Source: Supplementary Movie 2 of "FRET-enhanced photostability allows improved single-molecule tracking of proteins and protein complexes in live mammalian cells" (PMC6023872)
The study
The authors pair a photo-convertible or photo-activatable donor fluorophore with a nearby acceptor dye, so that energy can pass from donor to acceptor (FRET), and test how this affects the donor's behaviour in single-molecule imaging, first on purified proteins and then in mouse embryonic stem cells.

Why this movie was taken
It belongs to the tests on purified protein; there are no cells. A fusion of mEos3.2 and HaloTag, made in E. coli and carrying the dye JF646 on the HaloTag, was fixed at low density on a poly-L-lysine-coated coverslip and filmed by TIRF. Supplementary Movie 1 is the counterpart without dye. A single photo-conversion pulse is given in the first frame. By the methods, white spots are donor emission (photo-converted mEos3.2, around 587 nm); acceptor emission was not analysed. Trolox, a triplet-state quencher, was probably present, but the caption does not say so. One panel, 500 frames, 500 ms each, about 250 s. No scale bar or clock.

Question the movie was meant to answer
How bright are single mEos3.2 molecules carrying JF646, how long do they emit, and do they switch on and off?

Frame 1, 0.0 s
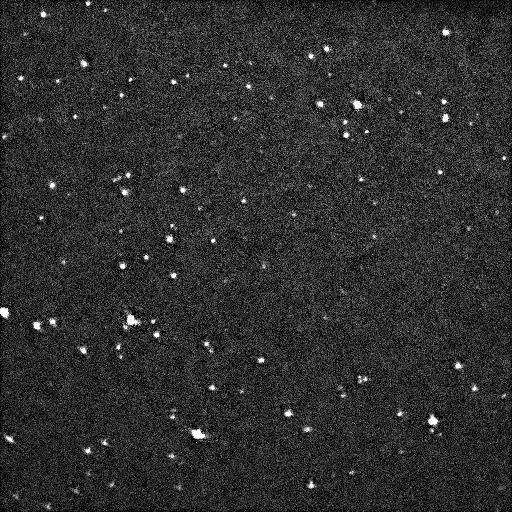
The system is a purified two-part protein: mEos3.2, a fluorescent β-barrel, fused to HaloTag, which covalently holds the dye JF646. Violet light drives cleavage of the mEos3.2 backbone beside the chromophore, extending its conjugation and shifting its emission to about 587 nm irreversibly. Each excited mEos3.2 can then emit, lose its energy as heat, pass it to JF646, or enter triplet or other dark states that lead to blinking or bleaching. Energy transfer should dim the donor but shorten its excited state, leaving less time for damaging chemistry. The movie asks how these effects balance in brightness, survival and switching.

Just now, at the conversion pulse, a sparse population of mEos3.2 is emitting: about a hundred separate spots, mostly near the diffraction limit, as expected for single fixed proteins. Proteins that are unconverted or already dark are invisible here. Spot intensities vary widely. Faint molecules may be transferring more energy to JF646, emitting for only part of the exposure, or sitting less favourably in the evanescent field; brighter ones may lack a working acceptor. The largest, irregular spots are probably clusters or overlapping molecules, so they are poor single-molecule evidence. One frame cannot separate these possibilities, nor show lifetime or blinking.

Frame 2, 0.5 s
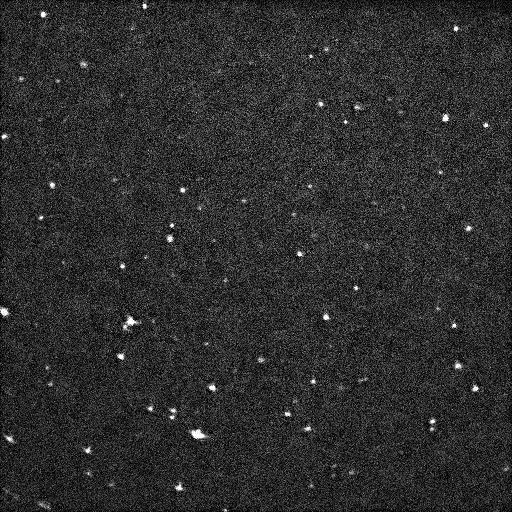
The converted mEos3.2 population is already turning over within one exposure: many molecules have stopped emitting, and a smaller number have started. Of the group left of centre, several bright proteins are gone or nearly so, while neighbours keep emitting in place, so these are losses of emission from fixed molecules rather than detachment of the whole layer. A single dark frame cannot tell bleaching from a reversible dark state.

New emitters have appeared at previously dark sites, and a few faint ones have brightened. These may be molecules converted by the pulse but initially dark, conversions finishing late, or proteins newly settled on the glass. Brightening could also mean fuller emission during this exposure, or loss of a working JF646 acceptor.

Some of the largest spots have shrunk or dimmed without vanishing, as expected if several emitters overlapped there, supporting the earlier cluster reading.

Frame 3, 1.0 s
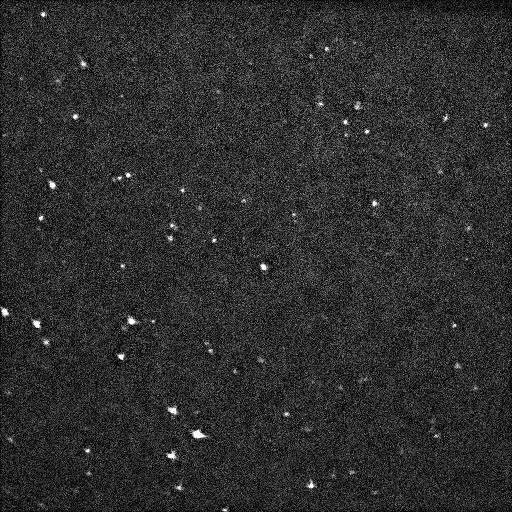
The mEos3.2 molecules keep turning over quickly, and some are already coming back. Within another half second, several bright, isolated ones near the centre and along the upper edge have gone dark, while others switched on, including one near the centre and a pair near the left edge. One of that left-edge pair was bright at 0.0 s and only a faint remnant at 0.5 s, and a molecule in the upper right was bright, dark and is now emitting again. Return at the same site within a second fits reversible dark or dim states of converted mEos3.2 better than slow conversion by the readout light or newly settled protein, although an unresolved neighbour could mimic it. Losses still slightly outnumber gains.

Toward the right, several molecules have dimmed without moving or vanishing. They may have gone dark partway through the exposure, blinked within it, or passed more energy to JF646; donor emission alone cannot distinguish these.

The irregular cluster left of centre has lost most of one lobe while the rest persists, strengthening the multi-emitter reading. The large spot below it barely changes, so its persistence says little about single-molecule lifetime.

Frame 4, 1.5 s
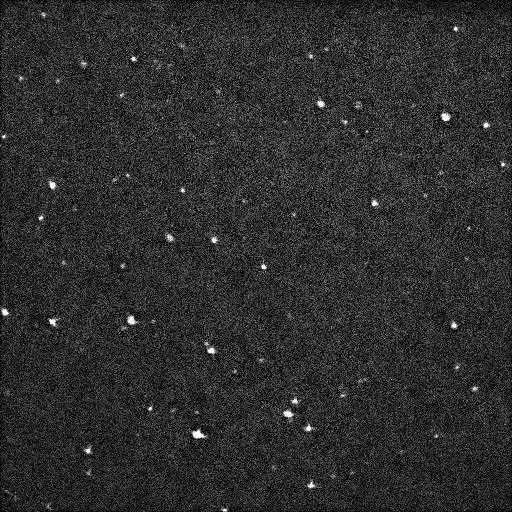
The mEos3.2 molecules are still switching off and on quickly, and this time gains roughly match losses. With no further conversion pulse described, this probably means that dark converted molecules keep feeding the emitting pool, though conversion by the readout light is not excluded.

Several molecules that were faint half a second ago, including two near the upper right and one below the centre, now shine strongly in place. Turning on late in the previous exposure would give this sequence. Loss of JF646 as a working acceptor could also unquench the donor, and only acceptor emission would separate the two.

In the lower left, several bright emitters went dark in one exposure. One at the left vanished as another appeared nearby; since neighbours stay fixed, this is probably separate switching rather than movement. A bright, irregular spot lower down lost almost all its emission at once, so irregular shape alone is weaker evidence for clusters than I suggested. The largest spot persists.

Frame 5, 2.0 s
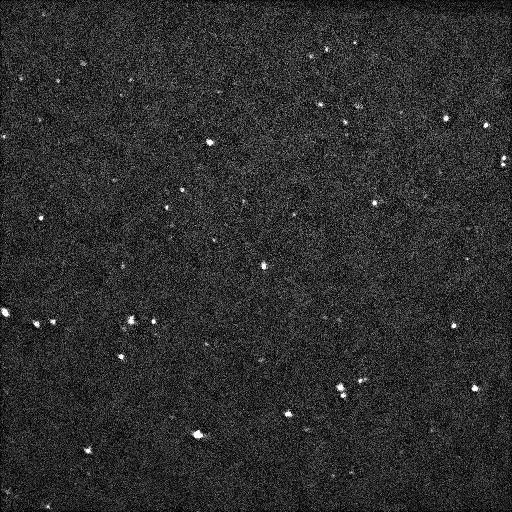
The mEos3.2 molecules keep switching independently, but losses now outnumber gains, so the emitting pool shrinks a little. Of three close neighbours below and right of centre, one stays bright, one goes dark and one is nearly gone. Near the lower centre a bright molecule vanishes while its faint neighbour persists. Such selective, single-exposure losses fit separate chromophores bleaching or entering dark states, not a shared loss of excitation or focus.

Emitters still start without another described pulse, and they have different histories. The one in the lower left was bright at 0.5 and 1.0 s and dark at 1.5 s, and the one beside a steady molecule at the right edge emitted at 0.0 s, so both are probably converted molecules returning from dark states. The bright one above centre sits where little or nothing was seen before; it may be a first return, slow conversion by the readout light or newly settled protein.

Several molecules, including one left of centre, dim without quite disappearing. Going dark early in the exposure would leave such a remnant, so low brightness alone is not evidence for FRET to JF646.

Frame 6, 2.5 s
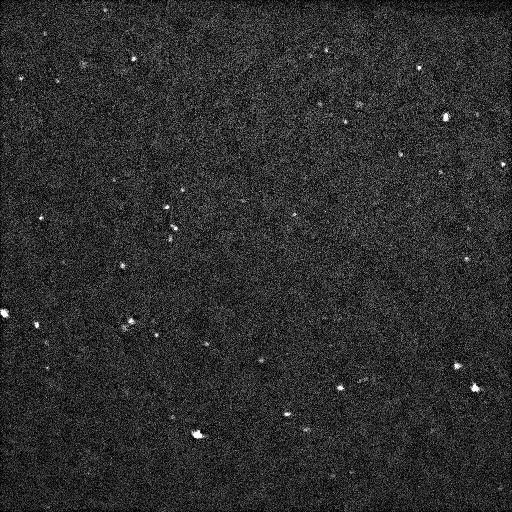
The emitting mEos3.2 pool contracts further, with bright losses exceeding bright gains. The bright molecule above and left of centre, probably the one noted as a new start at 2.0 s, is already dark, as is the bright one near the centre. If so, that on-period lasted no more than about two exposures, though bleaching and blinking remain indistinguishable. At the right edge, only one of the close pair still emits.

Fresh emission appears in the upper left, upper right and lower right. Left of centre, a bright molecule switches on against a faint one already emitting, with another strengthening just below. Such neighbours are probably independent proteins or a small aggregate, and could be mistaken for one blinking molecule.

In the lower left, one bright molecule goes dark as its close neighbour brightens. The neighbour was already faintly emitting, so this is separate switching, not movement. The irregular cluster beside them loses only part of its emission, again favouring several emitters there.

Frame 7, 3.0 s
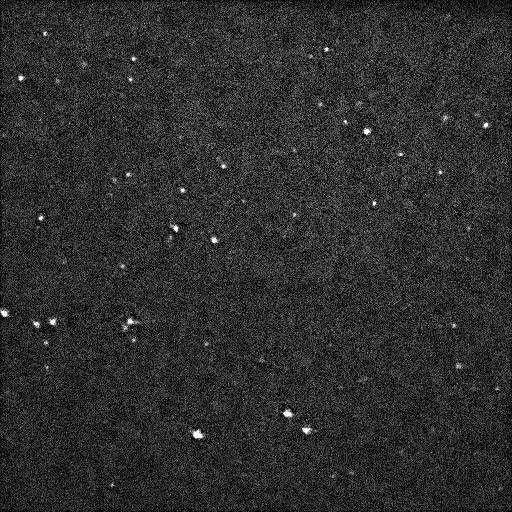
The emitting mEos3.2 pool stops shrinking over this interval: new starts match or slightly exceed losses, so the contraction at 2.0 and 2.5 s was not a steady decay. Bright molecules switch on at previously dark sites near the centre, toward the upper right and in the lower left, and two near the lower centre strengthen in place. Recovery from dark states remains the likeliest supply, with slow conversion by the readout light still possible.

Some of the brightest emitters stop just as abruptly. In the lower right, one large, bright spot vanishes while its neighbour only dims, and another in the upper right falls to a faint remnant. Such one-exposure losses fit single chromophores going dark, so high brightness, like irregular shape, is weak evidence for a cluster.

A few molecules above and right of centre stay dim in both frames. Steady dimness fits continuous energy transfer to JF646 better than a partial exposure does, although weak evanescent excitation or unfavourable dipole orientation could look the same.

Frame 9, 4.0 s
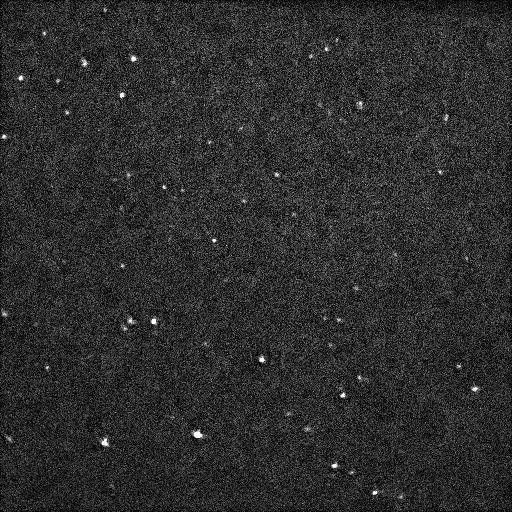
One mEos3.2 site now blinks for a second time: in the upper left, a bright emitter falls to a faint remnant for about half a second, then shines again at the same site, slightly brighter. It had also been dark at 2.0 s between bright exposures. At this density, one molecule repeatedly entering a reversible dark or dim state is the likeliest reading, though a second unresolved protein could mimic it. This strengthens the case that dark-state recovery feeds the emitting pool, which stays about as large or slightly larger over this second, with many new starts in the lower right and upper left.

On-periods differ widely. Some molecules, such as one near the centre, emit for a single exposure, whereas one beside the left-hand cluster switches on and lasts at least two.

The bright left-edge spot and one of the lower-centre pair drop to low emission and stay dim for two exposures. A partial exposure, which I offered for such remnants at 2.0 s, cannot explain these; a remaining second emitter, rapid blinking or renewed transfer to JF646 could.

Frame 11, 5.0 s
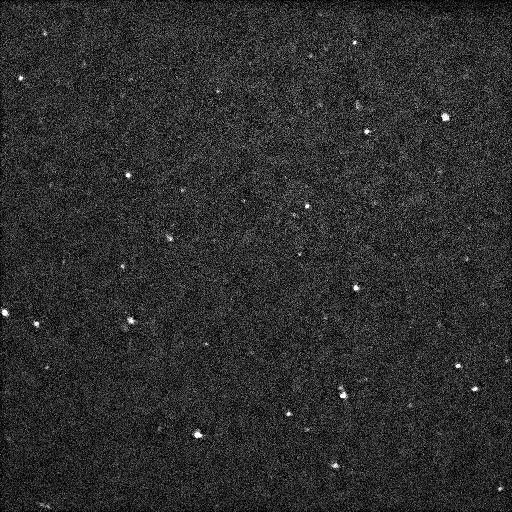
The emitting mEos3.2 pool contracts, with most losses falling in the first half second; new starts then partly refill it. The upper left empties molecule by molecule, and the molecule beside the left-hand cluster goes dark after about two exposures, fitting independent bleaching or dark-state entry.

Several molecules, rather than starting from darkness, step up from persistent dimness. One left of centre stays faint for two exposures and then shines strongly, while one in the upper right and the left-edge spot brighten and stay bright. A late start within one exposure cannot explain such sequences. JF646 bleaching or blinking could unquench the donor, but a second emitter or escape from rapid blinking would look similar. The left-edge recovery shows that its earlier dimming was not permanent loss of the site's emission.

Below and right of centre, two close molecules trade brightness twice. Both are visible together, so these are separate emitters fluctuating, not one moving protein.

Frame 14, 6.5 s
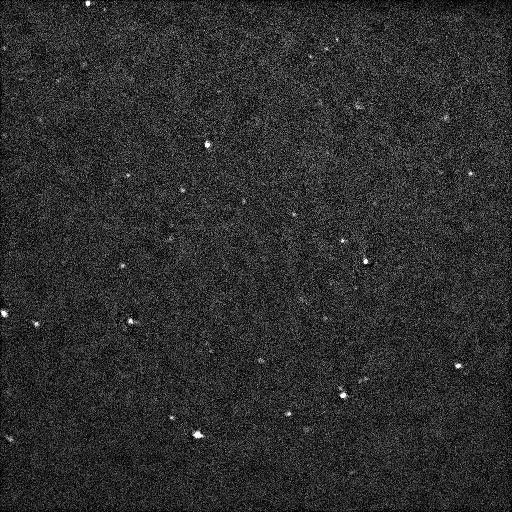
Reversible switching now shows at many sites, so the blinking seen in the first seconds appears common in these mEos3.2 molecules. A bright emitter near the left edge falls to a faint remnant for two exposures and returns at 6.5 s; one low in the field disappears, returns after one dark exposure and disappears again. The lower member of the close pair below and right of centre also blinks off at 5.5 s, while its upper neighbour shines more strongly. Overlapping proteins remain possible, but repeated recovery at fixed sites favours blinking. The left-edge emitter keeps a weak signal when low, so a dim, still-emitting level is as good a reading there as a dark state.

The bright pool still contracts, despite new emission near the upper edge and around the centre. An upper-right molecule and one left of centre stay bright through 5.5 s, then hold faint levels for two exposures. JF646 leaving its own dark state could restore quenching; a remaining second emitter or rapid donor blinking could look the same. The left-edge emitter dims and recovers again, making these alternatives likelier there than irreversible JF646 loss.

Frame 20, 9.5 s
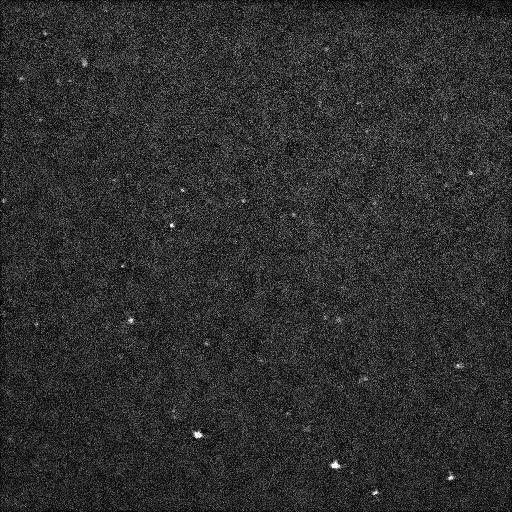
The same mEos3.2 sites now cycle repeatedly, while the bright pool thins further. In the lower part of the field one site is bright at 7.0 s, dark by 8.0 s, bright at 8.5 s, dim at 9.0 s and bright again at 9.5 s. The lower member of the close pair below and right of centre fades away by 7.5 s, returns for two exposures and goes dark again. Repetition at fixed sites favours reversible dark states, probably seconds or less here.

Two lower-centre molecules hold dim levels, brighten by 9.0 s and fall back by 9.5 s. Permanent JF646 loss cannot explain that return; rapid donor blinking, JF646 blinking or a second emitter could.

Neighbours still mislead: right of centre, one molecule stops after 7.5 s and another flashes at 9.0 s, clearly offset, so this is not recovery. The left-edge emitter fades to darkness by 9.5 s, possibly temporarily, while the largest spot persists.

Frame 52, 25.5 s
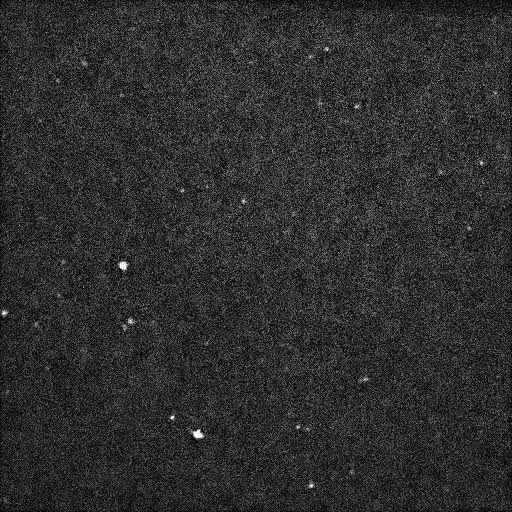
The mEos3.2 population separates into two behaviours: bright emission slowly becomes scarcer, from about 22 to 18 spots per exposure, while a large dim group persists. Over ten-second averages, more than half of the roughly one hundred sites that emitted at 0.0 s still give light, mostly faintly. Continued transfer to JF646 could dim and protect them, but rapid blinking, poor excitation or several proteins per site could too.

Switching stays fast. One lower-right emitter is faint at 12.0 s, flares at 13.0 s and then stops. Its bottom-edge neighbour is dark from 10.0 to 12.5 s, then returns in bursts of one or two exposures until 17.5 s, so dark periods can last about three seconds, longer than the second or so I suggested. A lower-centre site rises from dim to bright at 15.0 s and is back at its dim level by 17.5 s, so permanent JF646 loss cannot explain the brightening.

Left of centre, a fluctuating site roughly triples its light between one exposure and the next at 25.5 s without shifting, becoming its brightest so far and rivalling the largest spot. Several emitters at that site are more likely than one unquenched mEos3.2.

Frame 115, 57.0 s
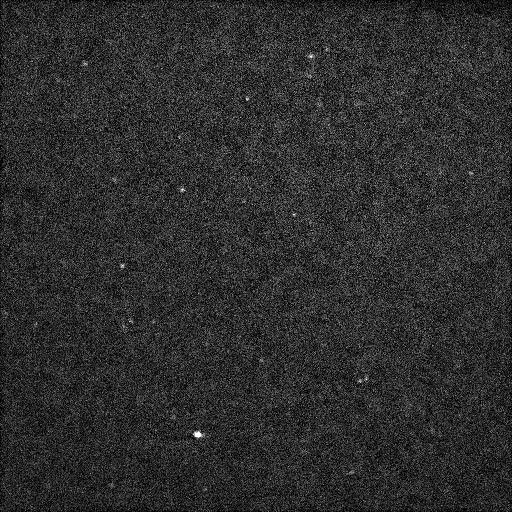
The bright part of the mEos3.2 population thins a little more, to about 13 spots per exposure, yet nearly half of the original sites still emit, mostly dimly, almost a minute after the only described conversion pulse. Surviving sites keep changing level. One above centre is clear at 25.5 s, dimmer at 31.0 and 36.0 s, bright at 41.0 and 52.0 s, and dim again at 57.0 s. It is dim rather than dark between surges, so these look like changes between two emitting levels, as intermittent JF646 quenching, rapid donor blinking or a second emitter would give. Others look spent: the bottom-edge emitter never returns in this interval, so it is probably bleached.

The site left of centre falls from its surge to ordinary levels in the very next exposure and keeps fluctuating, so a stably settled aggregate is unlikely; a brief coincidence of emitters or transient debris remains possible.

Above and left of centre, one molecule stays detectable throughout at varying brightness. Transfer to JF646 could protect it, but repeated recovery could also give such longevity. Isolated flashes in the upper right could be dark-state returns or fresh conversion by readout light.

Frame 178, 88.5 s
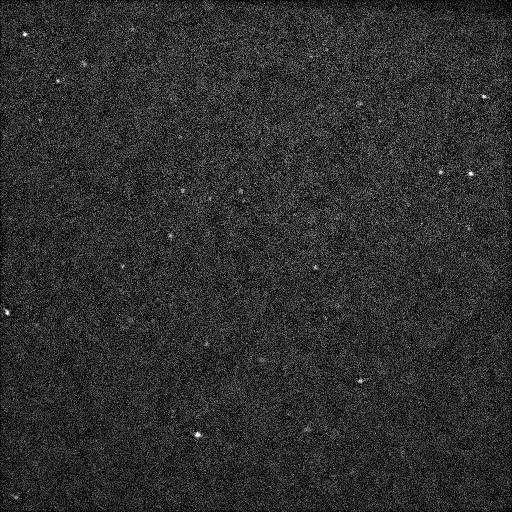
The bright mEos3.2 pool is nearly level, averaging about 14 and then 12 spots per exposure, so losses slightly exceed recovery; the higher number at 88.5 s than at 57.0 s is a momentary fluctuation. The dim group hardly changes, with some 45 of the original sites still emitting. Two upper-left sites flash, at 67.5 and 73.0 s, and shine again at 88.5 s: the first falls back to a dim level between, the second to darkness. One near the upper centre is a late starter, unseen until about 47 s; it is bright at 62.0 s, dimmer at 67.5 s, bright at 78.0 s and dark afterward. Late conversion by readout light or new settling could supply such first-time emitters, while returns at old sites need a reversible state.

Two neighbours near the right edge switch separately: only the inner one shines at 73.0 s, and both shine at 88.5 s.

Two molecules left of centre stay detectable at every sampled time while varying in brightness. JF646 may protect them by shortening the excited state, though this movie alone does not report the transfer. The largest spot swells at 67.5 s and then shrinks without vanishing, again favouring several emitters.

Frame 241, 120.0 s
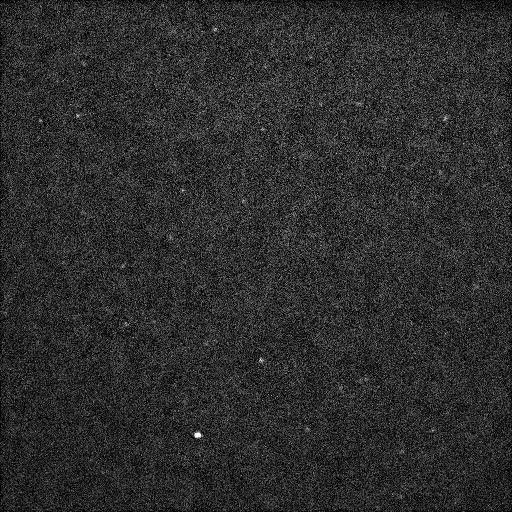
The bright mEos3.2 pool is still slowly running down, from about 11 to just under 10 spots per exposure, while the dim survivors hold: over forty original sites still emit on average. Most bright molecules from 88.5 s, including those in the upper left and at the left edge, are dark or dim by 120.0 s, and the remaining single spots are mostly faint, so losses to bleaching, long dark states or dim states still slightly exceed recovery.

Near the right edge, the outer of the two neighbours is bright at 94.0 s and then stops, with no bright return seen. The inner one fades, recovers at 104.0 and 109.5 s, and fades to a dim level again.

Above and left of centre, the long-lived molecule becomes bright at 99.0 s, then returns to dimness. Fixed poor excitation or permanent JF646 loss cannot explain that sequence; JF646 blinking, altered donor blinking or a second emitter could.

The left-hand cluster resolves into two close lobes at 109.5 s, and the largest spot stays bright throughout; several emitters remain likely in both.

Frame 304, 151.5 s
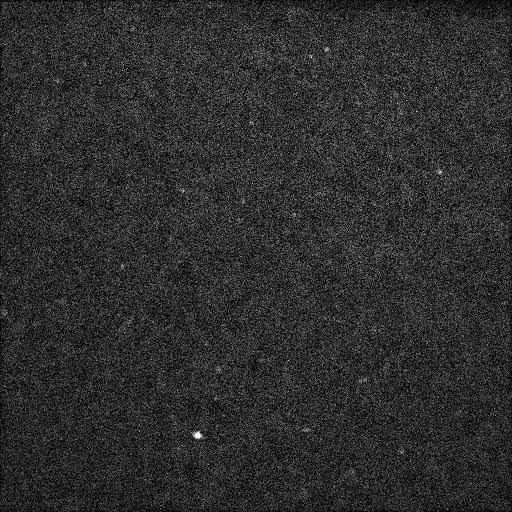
The remaining mEos3.2 population turns over with only slight further thinning, from about 9 to 8 bright spots per exposure; the very few seen at 151.5 s are a momentary low. Several dim survivors brighten and fall back between 125.0 and 146.0 s.

Recurrent sites supply much of this emission. Toward the right edge, the inner emitter followed earlier strengthens from faint to clear by 136.0 s, falls to dimness at 141.0 s, shines strongest at 146.0 s and weakens by 151.5 s, without going dark at these times. Repeated reversals rule out permanent JF646 loss as the whole explanation; faster donor blinking or intermittent JF646 quenching fits, though a second emitter is possible. A separate emitter above it also fades and returns, but their fluctuations are essentially uncorrelated, so a shared change in excitation or focus is unlikely.

Above and left of centre, the long-lived molecule brightens again at 130.5 and 146.0 s. One lobe of the left-hand cluster fades while the other holds a dim level, so the cluster is weak rather than wholly dark by 151.5 s. The largest spot persists.

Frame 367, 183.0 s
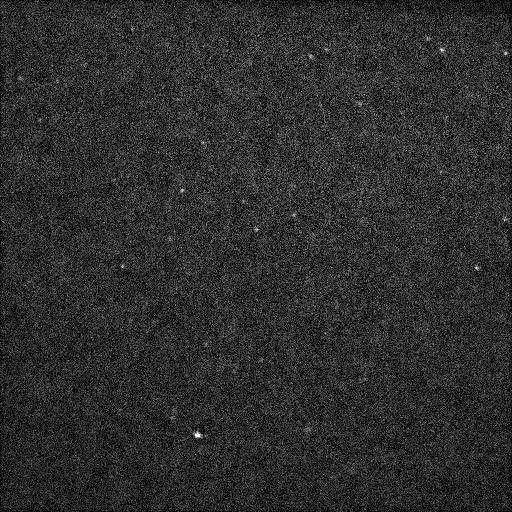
The mEos3.2 population still turns over without clearly running down. Several more molecules emit at 183.0 s than at 151.5 s, mostly toward the upper right and right edge, but that count fluctuates between sampled times and is probably not a trend.

Dim survivors surge and fall back separately. Above and left of centre, the long-lived molecule peaks at 167.0 s, a neighbour to its right peaks at 178.0 s, and a third near the centre peaks at 172.5 s. Intermittent JF646 quenching would do this, as would changing donor blinking or a second emitter.

Emission patterns differ sharply. One molecule left of centre shines brightly at 157.0 s and at no other sampled time, while one at the upper right edge, unseen until 160.5 s, is detected at every sampled time from 162.0 s. After so long without emission, readout-light conversion or new settling is at least as likely as dark-state recovery.

The left-hand cluster continues at its dim level, flickering between its two lobes through 178.0 s, so it is neither fully dark nor bleached.

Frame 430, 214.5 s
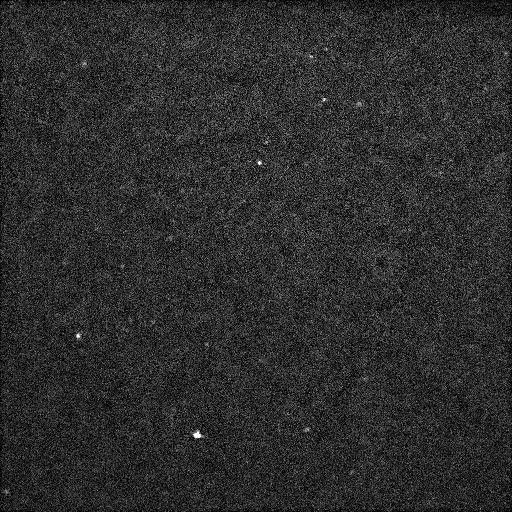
The mEos3.2 population keeps turning over at a low level, and the higher count at 183.0 s was indeed a fluctuation: its bright emitters in the upper right and right edge soon go dark or dim. New flashes replace them elsewhere, including two above the centre and one at lower left at 214.5 s.

The long-lived molecule above and left of centre is clear at 209.0 s and drops to about half its usual brightness at 214.5 s, but does not go dark; a weak signal remains at its site in every exposure of this interval. Its continuity fits a dim, still-emitting level punctuated by brighter spells. Another survivor, left of centre, brightens at 209.0 s and falls back to faint emission. Intermittent JF646 quenching, changing donor blinking or a second emitter remains possible for both.

Near the centre, a brilliant flash at 193.5 s lies slightly offset from a recurrent dim site, probably a separate molecule rather than an unquenched survivor. The largest spot swells at 188.0 and 209.0 s and shrinks between, as several switching emitters would.

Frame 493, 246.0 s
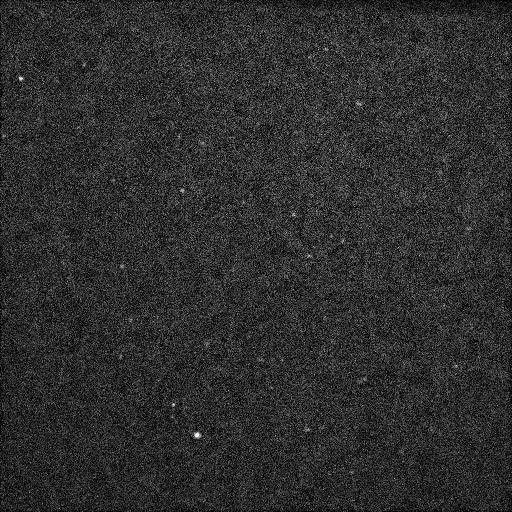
The mEos3.2 population still switches at a low level, with little further decline: the brightest single emitters of 214.5 s are dark or faint by 246.0 s, while others emit. One at the upper left that is bright at 246.0 s is an original site, dim for most of this interval, so this is a resurgence rather than a new molecule. By contrast, a brilliant flash near the upper edge at 235.0 s lasts a single exposure.

The long-lived molecule above and left of centre stays dim but detectable from 214.5 s and strengthens to its usual brightness by 246.0 s, so it was never lost. Near the centre, a recurrent dim site is bright at 225.0 and 230.0 s, then stays dimmer. The left-hand cluster is dim, bright at 241.0 s, then dim again. All fit intermittent JF646 quenching or changing donor blinking.

The largest spot again shrinks and swells without vanishing, favouring several emitters.

About forty of the original sites are thus still active four minutes after conversion. Whether JF646 causes that longevity cannot be read from donor emission alone.

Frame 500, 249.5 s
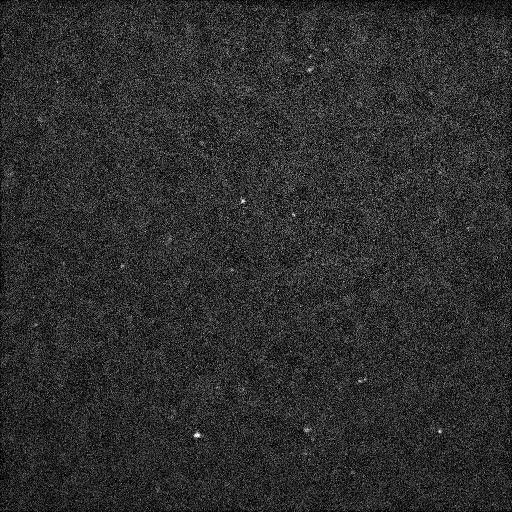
The surviving mEos3.2 molecules are still changing level within half a second to a few seconds as the recording ends. Near the centre, one molecule shines brilliantly for a single exposure at 246.5 s, then falls to barely detectable emission.

Several sites move between dim and bright levels. Left of centre, one strengthens from faint emission, stays bright from 248.0 to 249.0 s and dims again; another above centre is mostly faint until it flares at 249.5 s. A third near the centre fades at 247.0 s and recovers by 248.5 s, keeping a weak signal between. Because such sites seldom go fully dark, intermittent JF646 quenching or rapid donor blinking within an exposure fits them better than a long donor dark state, though a second emitter is possible.

The long-lived molecule above and left of centre falls to its faint level at 249.5 s after staying clear since 247.0 s, as it has done before, so this is neither bleaching nor clear darkness. Near the upper edge, a 248.5 s flash and a 249.5 s emitter are clearly offset, so they are separate molecules. The largest spot persists.

